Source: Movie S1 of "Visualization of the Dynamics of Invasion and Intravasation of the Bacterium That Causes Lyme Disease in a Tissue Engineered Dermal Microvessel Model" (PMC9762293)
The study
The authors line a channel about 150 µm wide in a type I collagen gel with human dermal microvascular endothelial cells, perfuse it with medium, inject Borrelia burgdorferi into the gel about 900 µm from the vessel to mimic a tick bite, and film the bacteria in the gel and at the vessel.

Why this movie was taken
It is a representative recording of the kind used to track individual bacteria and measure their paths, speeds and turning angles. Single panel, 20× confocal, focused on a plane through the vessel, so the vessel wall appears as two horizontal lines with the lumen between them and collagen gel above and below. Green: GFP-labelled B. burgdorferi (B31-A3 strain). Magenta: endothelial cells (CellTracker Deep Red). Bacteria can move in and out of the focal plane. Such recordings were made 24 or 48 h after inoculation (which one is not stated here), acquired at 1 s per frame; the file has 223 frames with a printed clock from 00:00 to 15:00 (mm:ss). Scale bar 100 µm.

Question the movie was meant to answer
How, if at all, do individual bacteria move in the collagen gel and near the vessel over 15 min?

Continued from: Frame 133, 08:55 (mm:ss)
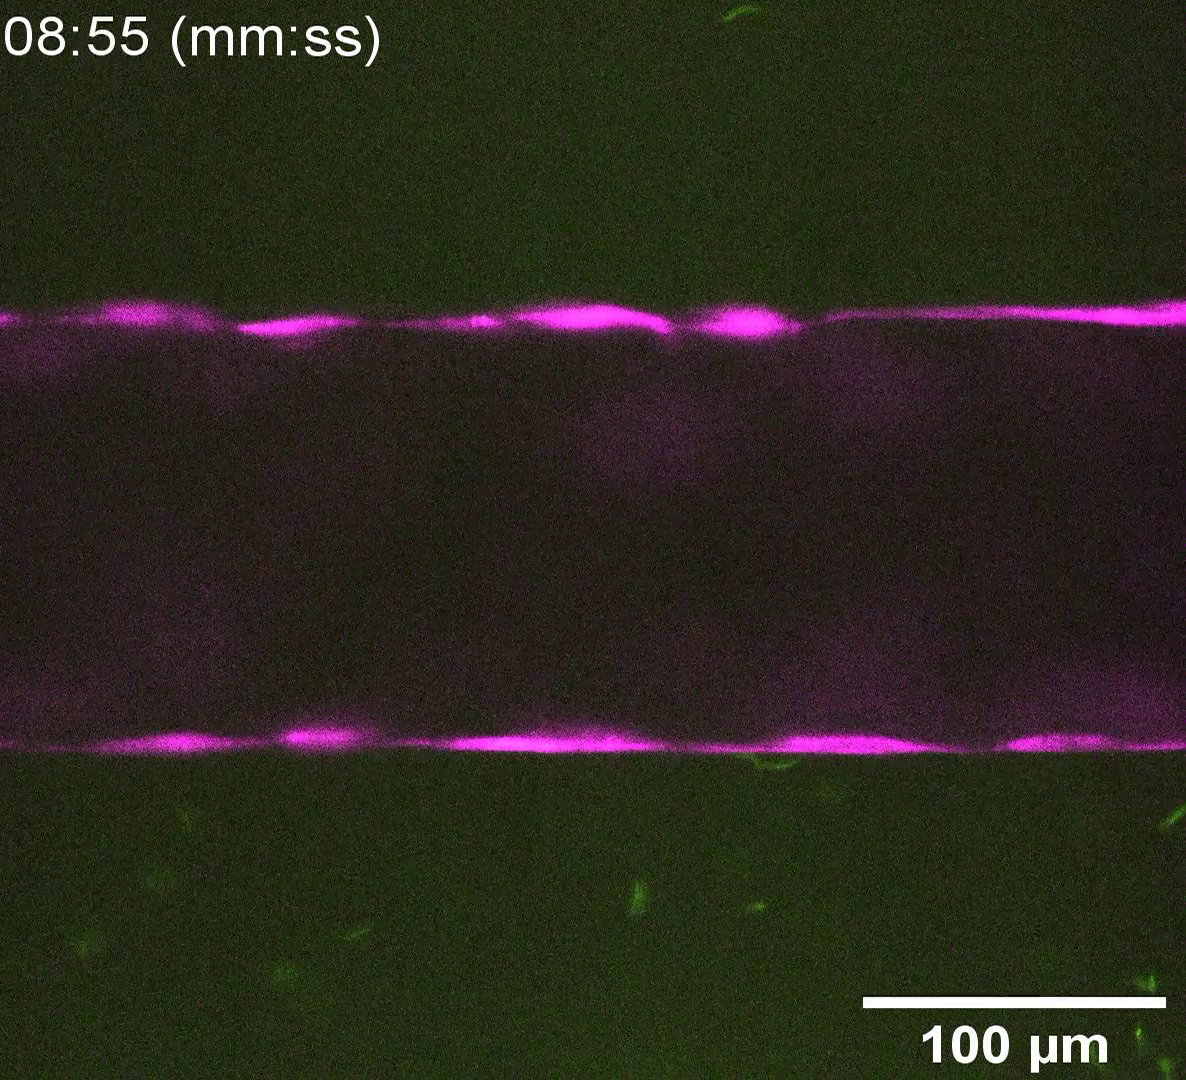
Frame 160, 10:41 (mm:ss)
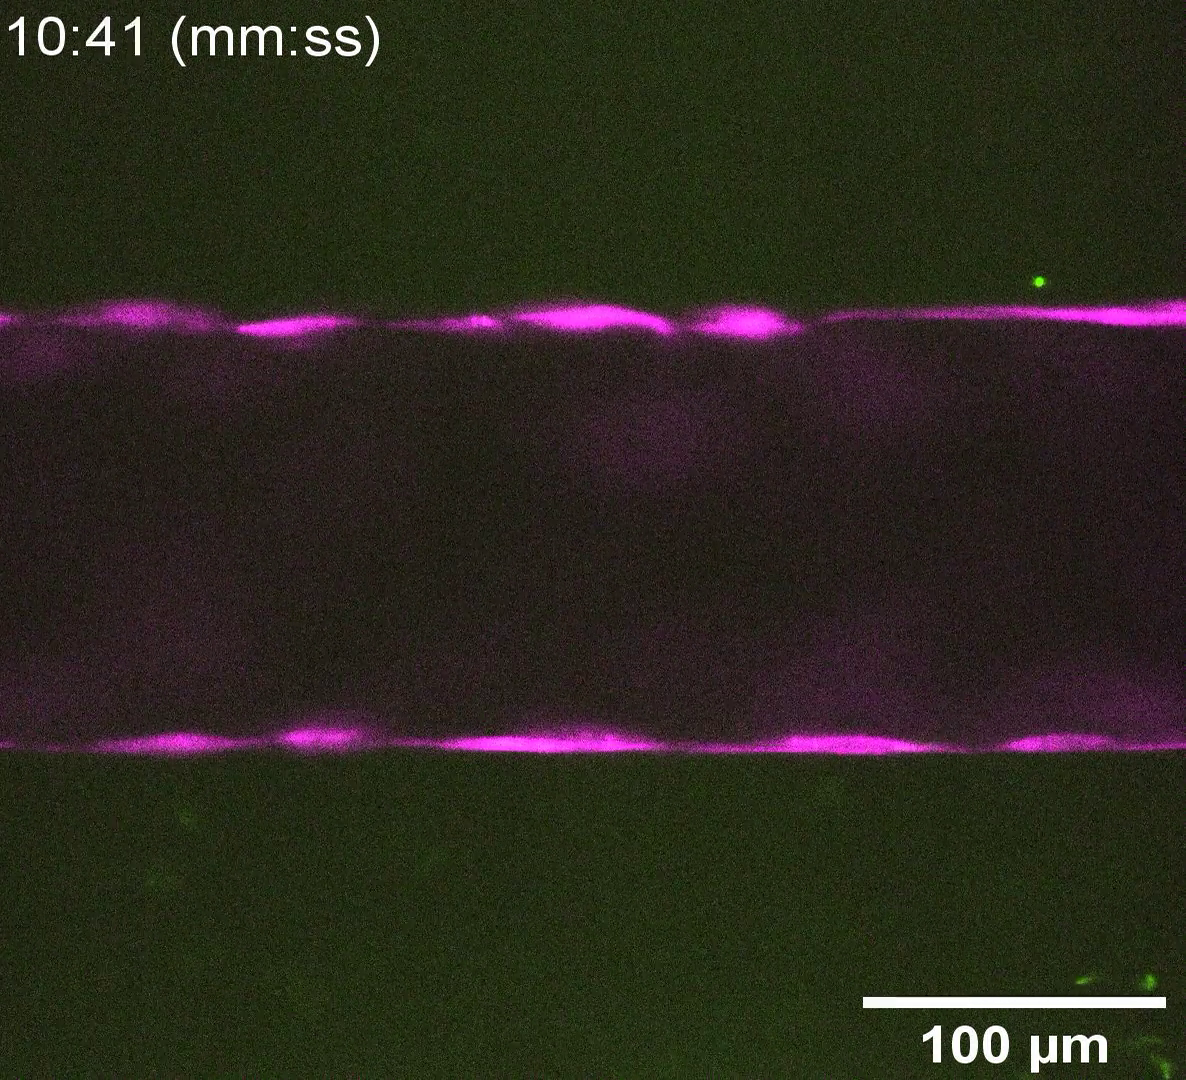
The bacterium bowed beside the endothelium does not let go: it feeds itself into the wall and travels along the endothelial cell, the closest approach to entry so far. At 09:10 one end is already level with the thin stretch between cell bodies. By 09:17 the body doubles back, with one arm along the wall and the other in the gel, and by 09:28 only about 5 µm still juts outward. From 09:35 to 09:50 all of it lies against the gel-side face of the endothelial cell's edge. It then runs beneath or through that cell, about 37 µm by 10:10 (near 2 µm/s), pauses, and reaches the far edge by 10:41. Over this passage its GFP moves from outside the endothelium to the middle of the layer. The signal stays narrow until about 10:31, so wall curvature above or below the plane is an unlikely explanation. Squeezing between endothelium and matrix, or an entry in progress, both fit; no GFP is visible free in the lumen, so crossing is not proven.

In the gel, probably one spirochete creeps along the vessel at about 1 µm/s from 09:50 to 10:21, roughly 30 µm from the wall. It swings nearly perpendicular, as if squeezing through fibres, and fades by 10:41. On the opposite side, a bacterium comes in to about 11 µm and is a bright compact spot, perhaps end-on, at 10:40. The two long-lodged cells and a deeper one hold their sites.

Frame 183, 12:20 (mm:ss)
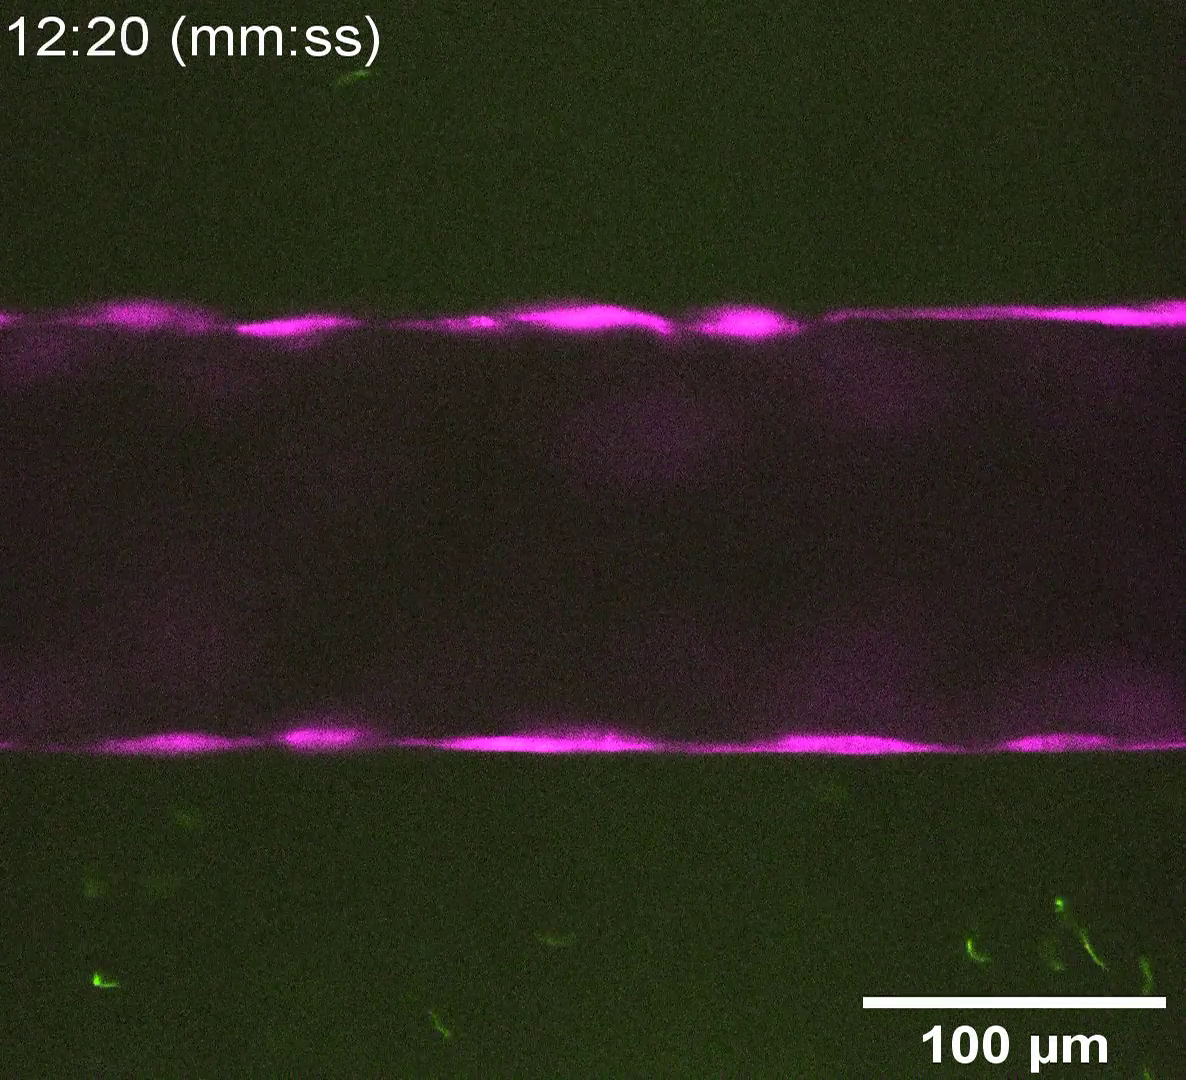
Contact with the endothelium ends on one wall and resumes on the other, so wall contact is intermittent rather than building up. The bacterium that travelled along the endothelial cell is last seen at 10:47 at its far edge, blurred and level with the cell's lumenal face. It may have entered the vessel and been carried off by flow, or moved out of the plane; no GFP is resolved in the lumen. On the opposite side, the compact bacterium tilts onto the wall by 10:47. Blurred GFP overlies the endothelium there until about 11:12, then a faint body hovers a few micrometres outside until 11:45, so that contact lasted roughly 25 s.

On that sparser side, probably one spirochete, alternately compact and elongated as it tilts, works from about 59 to 80 µm off the wall between 11:20 and 12:20. At roughly 0.4 µm/s net, most of its effort probably goes into turning and threading between fibres.

Across the vessel, a deep cell stays put until 11:45, shifts about 20 µm along the vessel by 12:01 (over 1 µm/s), then slows and hooks by 12:20. Several bacteria gather in view 50–75 µm from the wall, but swimming into the plane explains this as well as recruitment. The deep site-holding cell swings from compact to lengthwise in place, so it is retained but probably motile. The two lodged cells remain, with another dim one about 14 µm from the wall.

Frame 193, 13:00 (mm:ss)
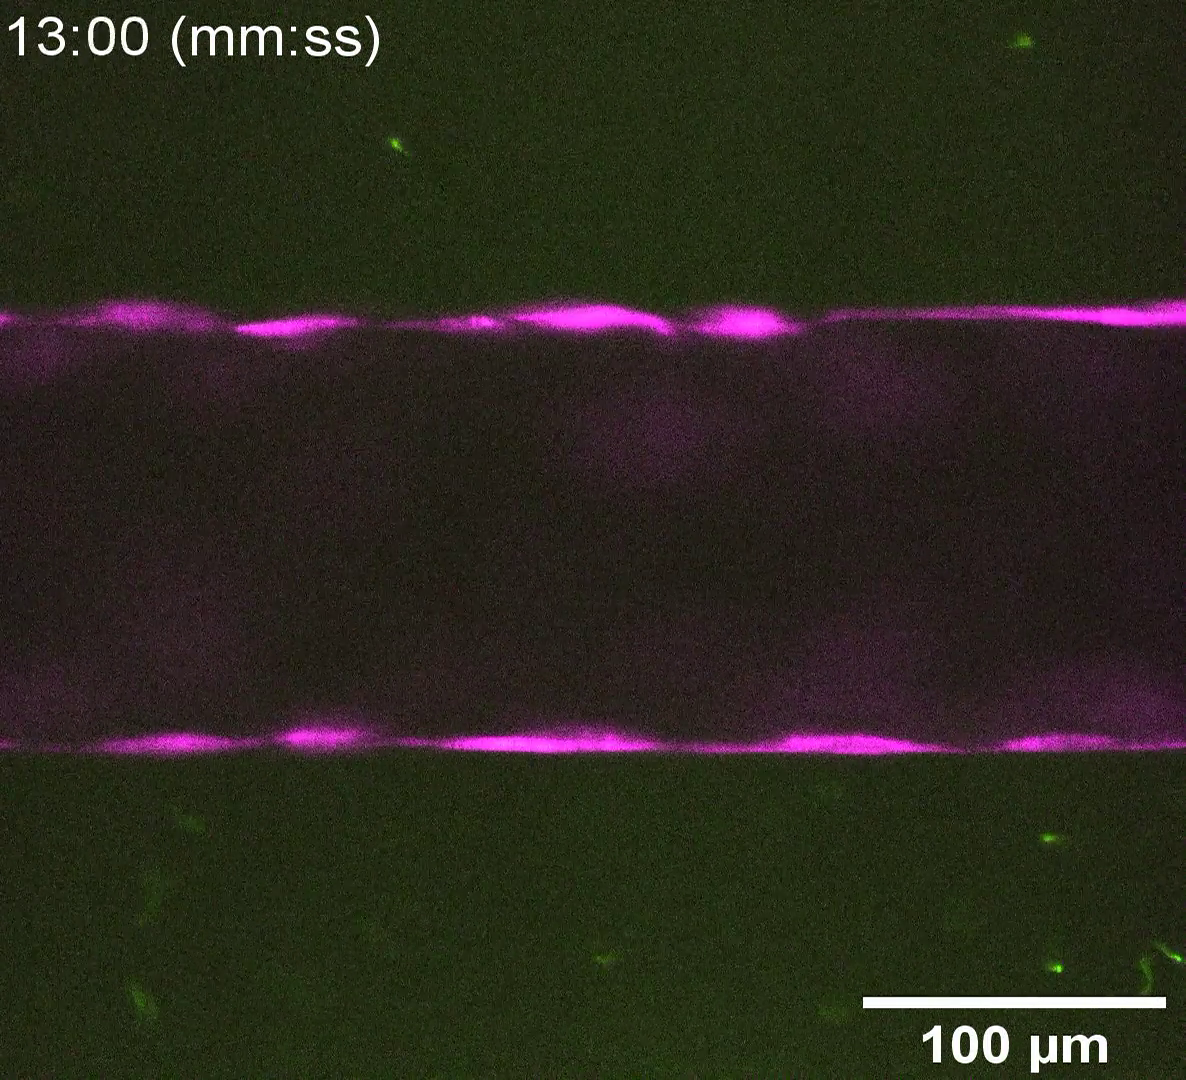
*Borrelia* are approaching on both sides of the vessel in uneven bursts. On the sparser side, probably one spirochete turns almost in place until 12:31, moves along the vessel, then heads inward about 16 µm between 12:45 and 12:50, exceeding 3 µm/s. It then stalls, compact, 53–56 µm from the wall. Across the vessel, a nearly perpendicular cell closes from about 92 to 62 µm by 12:50 at just over 1 µm/s, then is gone from view; another, by likely identity, goes from 53 to 31 µm by 12:45 and is there again at 13:00.

A deep hooked cell holds until 12:31, then straightens and shifts about 10 µm, as if released from a fibre. Another flips orientation repeatedly while drifting only 0.4 µm/s.

The earlier group breaks up as its members diverge or leave the plane, which weakens recruitment as its explanation. Dim lodged cells remain, no bacterium clearly touches the endothelium, and no GFP is visible in the lumen.

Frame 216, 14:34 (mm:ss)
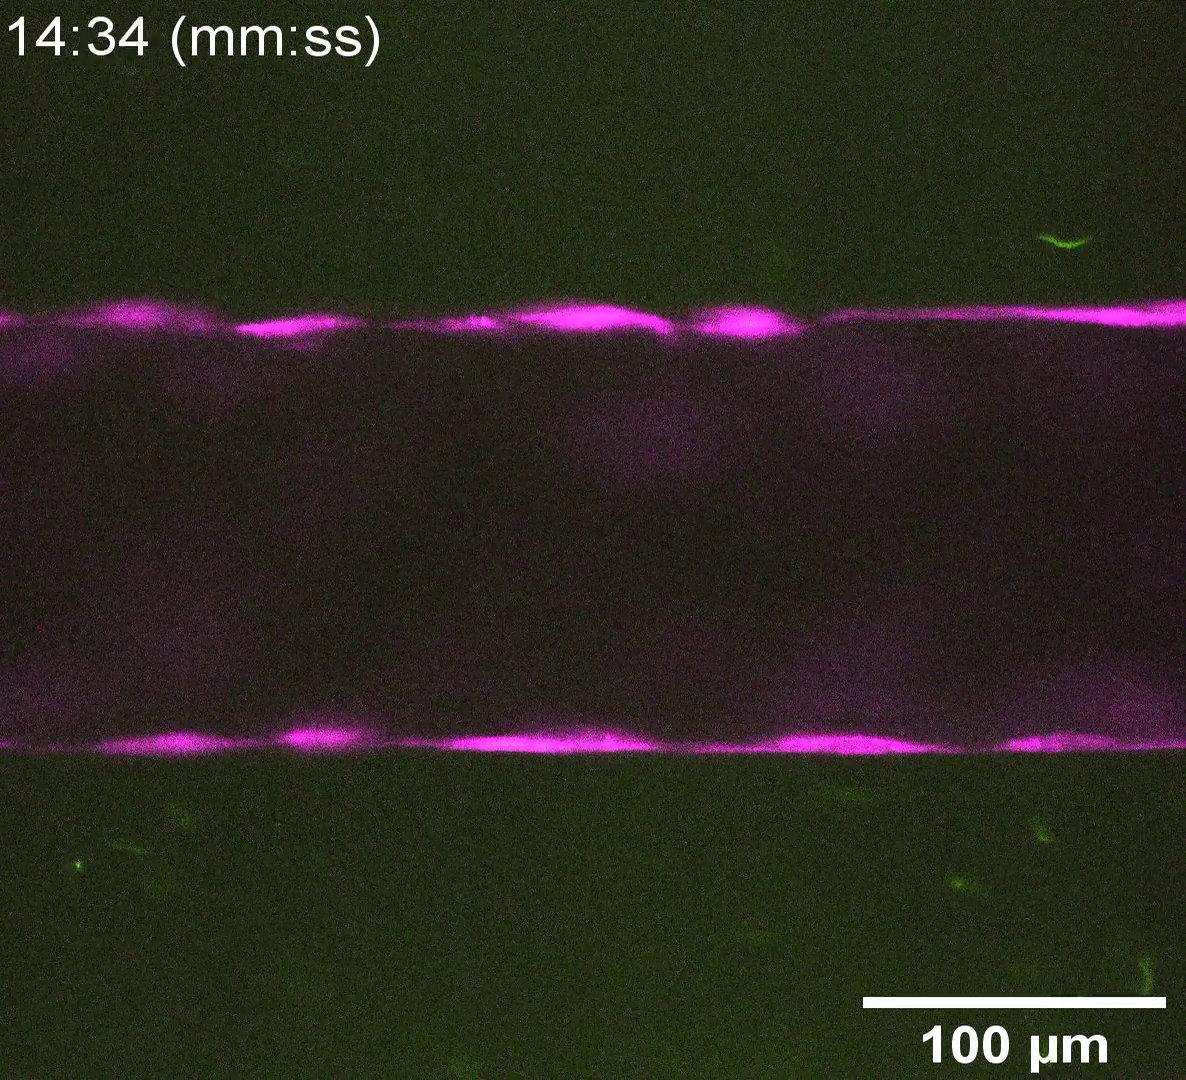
*Borrelia* keep alternating between runs and temporary holds, with none clearly crossing the endothelium and no GFP visible in the lumen. On the sparser side, the stalled compact cell lies lengthwise by 13:15 with almost no shift, so it turned or tilted within the matrix. A faint body about 9 µm farther from the wall at 13:20–13:25 is probably the same cell backing off; it has left view by 13:34. Elsewhere on that wall, faint GFP overlies the endothelium at 14:05–14:20, and a bacterium stands about 20 µm outside it at 14:25, so a brief contact may have ended there. By 14:34 a curved spirochete, probably that one, lies about 24 µm out.

Across the vessel, the cell 30 µm out is gone from view by 13:04, while another comes into focus about 45 µm out and some 34 µm along the vessel. A single run between these sites would need 7 µm/s or more, so exchange through the focal plane is likelier. That second cell slows and swings toward perpendicular by 13:34. A hooked cell at 14:00 may be the compact one at 14:05, displaced about 20 µm along the vessel, which then holds 44 µm out through 14:34. Two others hold for about 45–50 s before being lost, suggesting reversible trapping. The deep site-holding cell and dim lodged cells remain, so retention times differ widely.

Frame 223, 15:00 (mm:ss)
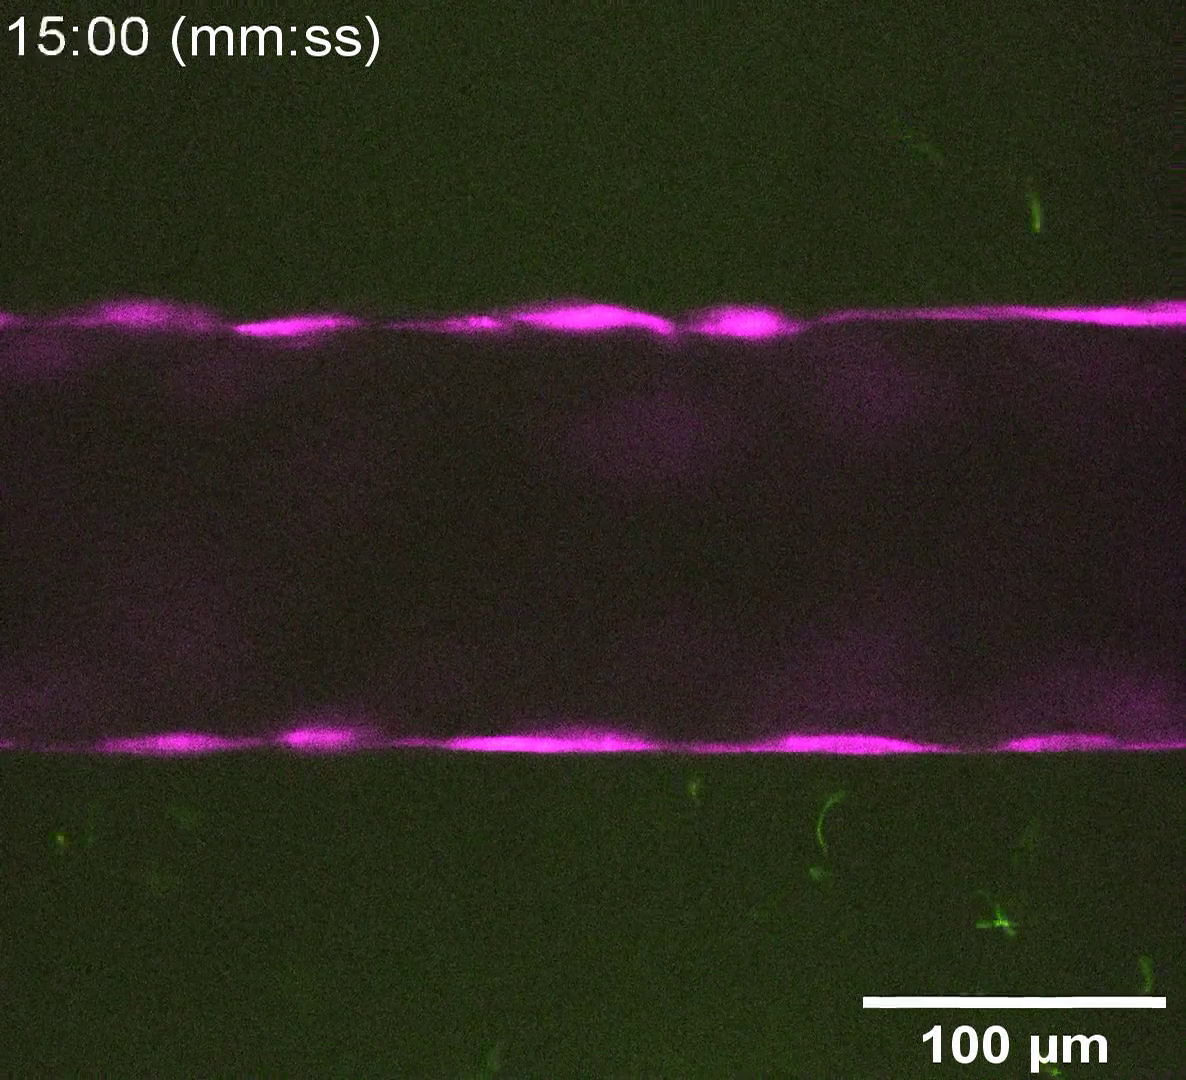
*Borrelia* end the recording still motile in collagen, with no sharp endothelial contact and no GFP visible in the lumen. About 17 µm from the wall, a curved spirochete comes into clear view at 14:35 and bows more deeply, swinging toward perpendicular by 14:54 while its near end hardly advances. Its flagella are probably flexing a body held by fibres. Another, first seen at 14:50 about 18 µm out, has drifted to about 12 µm by 15:00.

A bright cell 29 µm from this wall at 14:45 may be the one about 50 µm out at 14:50, running away at over 4 µm/s; release of the cell held at 44 µm is the alternative. The cross-shaped GFP there at 15:00 is probably two overlapping bacteria or one sharply bent.

On the sparser side, the curved cell reverses its bend almost in place within a second and fades by 14:40. Faint, blurred GFP overlies that wall from about 14:35 to 15:00, perhaps a bacterium against the endothelium just above or below the plane. The deep site-holding cell and the dim lodged cells remain. Over 15 min, then, the movie shows runs, flexing, reversible trapping, temporary contact and one passage along an endothelial cell, but no demonstrated crossing in this plane.

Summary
This model dermis holds a perfused human endothelial vessel in collagen, with *Borrelia* swimming in the matrix. Their enclosed flagella, known from other work, bend the whole body, so the same machinery can drive runs or flexing in place. From 00:00 the bacteria behaved as a mixed population. Many ran at 2–3 µm/s, and one reached about 5 µm/s (00:31–00:45), then stalled, turned or apparently reversed (04:35, 05:40); others stayed lodged. Trapping was often reversible: a dim cell that sat 10–12 µm from the wall from about 02:40 swam off at 05:50, and one held about 40 µm out from 05:55 had left by 08:35. Two dim cells 25–45 µm out kept their sites from 00:00 to 15:00.

Wall contacts ranged from seconds to minutes. One bacterium was level with the endothelial layer from 05:25 to 07:31, swung partly out at 07:35, and left the wall by 08:15. Another emerged beside an endothelial cell at 07:20, bowed against the wall, then fed itself into it and passed along the cell from 09:10 to 10:47. Later contacts were brief or blurred (10:47–11:12, 14:05–14:20, about 14:35–15:00). The endothelial walls kept their shape, and no GFP was seen free in the lumen.

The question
The movie answers it partly. It clearly shows that individual bacteria move in collagen by intermittent runs, turning, flexing and holds (00:14, 00:25–00:45, 12:20–13:00). Near the vessel they approach, touch, slide along it, enter its outline and leave. Cells swam both toward and away from the wall (00:31–00:45, 01:10–01:20, 06:05–06:27), so I saw no steady attraction, though the whole population was not measured. Crossing was not demonstrated, but 09:10–10:47 is a good candidate. A companion recording of this study shows a crossing finished in about 3 s, so with roughly 5 s between many views, and flow in the lumen, entry could be missed. Movement out of plane makes many identities probable only, so speeds are projected estimates.

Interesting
1. *Passage along an endothelial cell.* From 09:10 to 10:47 one bacterium moved about 60 µm while its GFP shifted from the gel side to the lumenal edge of the cell's profile. It could be crawling under the cell or entering through it; internalized spirochetes are known from cultured dermal endothelium (PMC11792520). Confidence: high for the passage, low for entry. Test with fast 3D imaging and labelled basement membrane and membrane dye.

2. *Stay and withdrawal.* The bacterium held from 05:25 to 07:31 came partly out into the gel, so embedding need not commit a cell to entry. In mouse venules, most stationary adhesions were embedded, usually at junctions (PMC2408724). Several contacts here fell at tapered edges or thin stretches (02:10, 05:11–05:50, 07:20–09:10). Confidence: moderate for withdrawal, low for junction preference. Label VE-cadherin and compare contact positions with randomized ones.

3. *Lodged is not dead.* Cells motionless for over two minutes later swam (05:50, 08:35), and one deep cell bent in place for about eight minutes. The two cells fixed for 15 min may be dead or tightly lodged. Confidence: high that holds can end, low on viability. Combine viability dye, collagen reflection imaging and motility mutants.

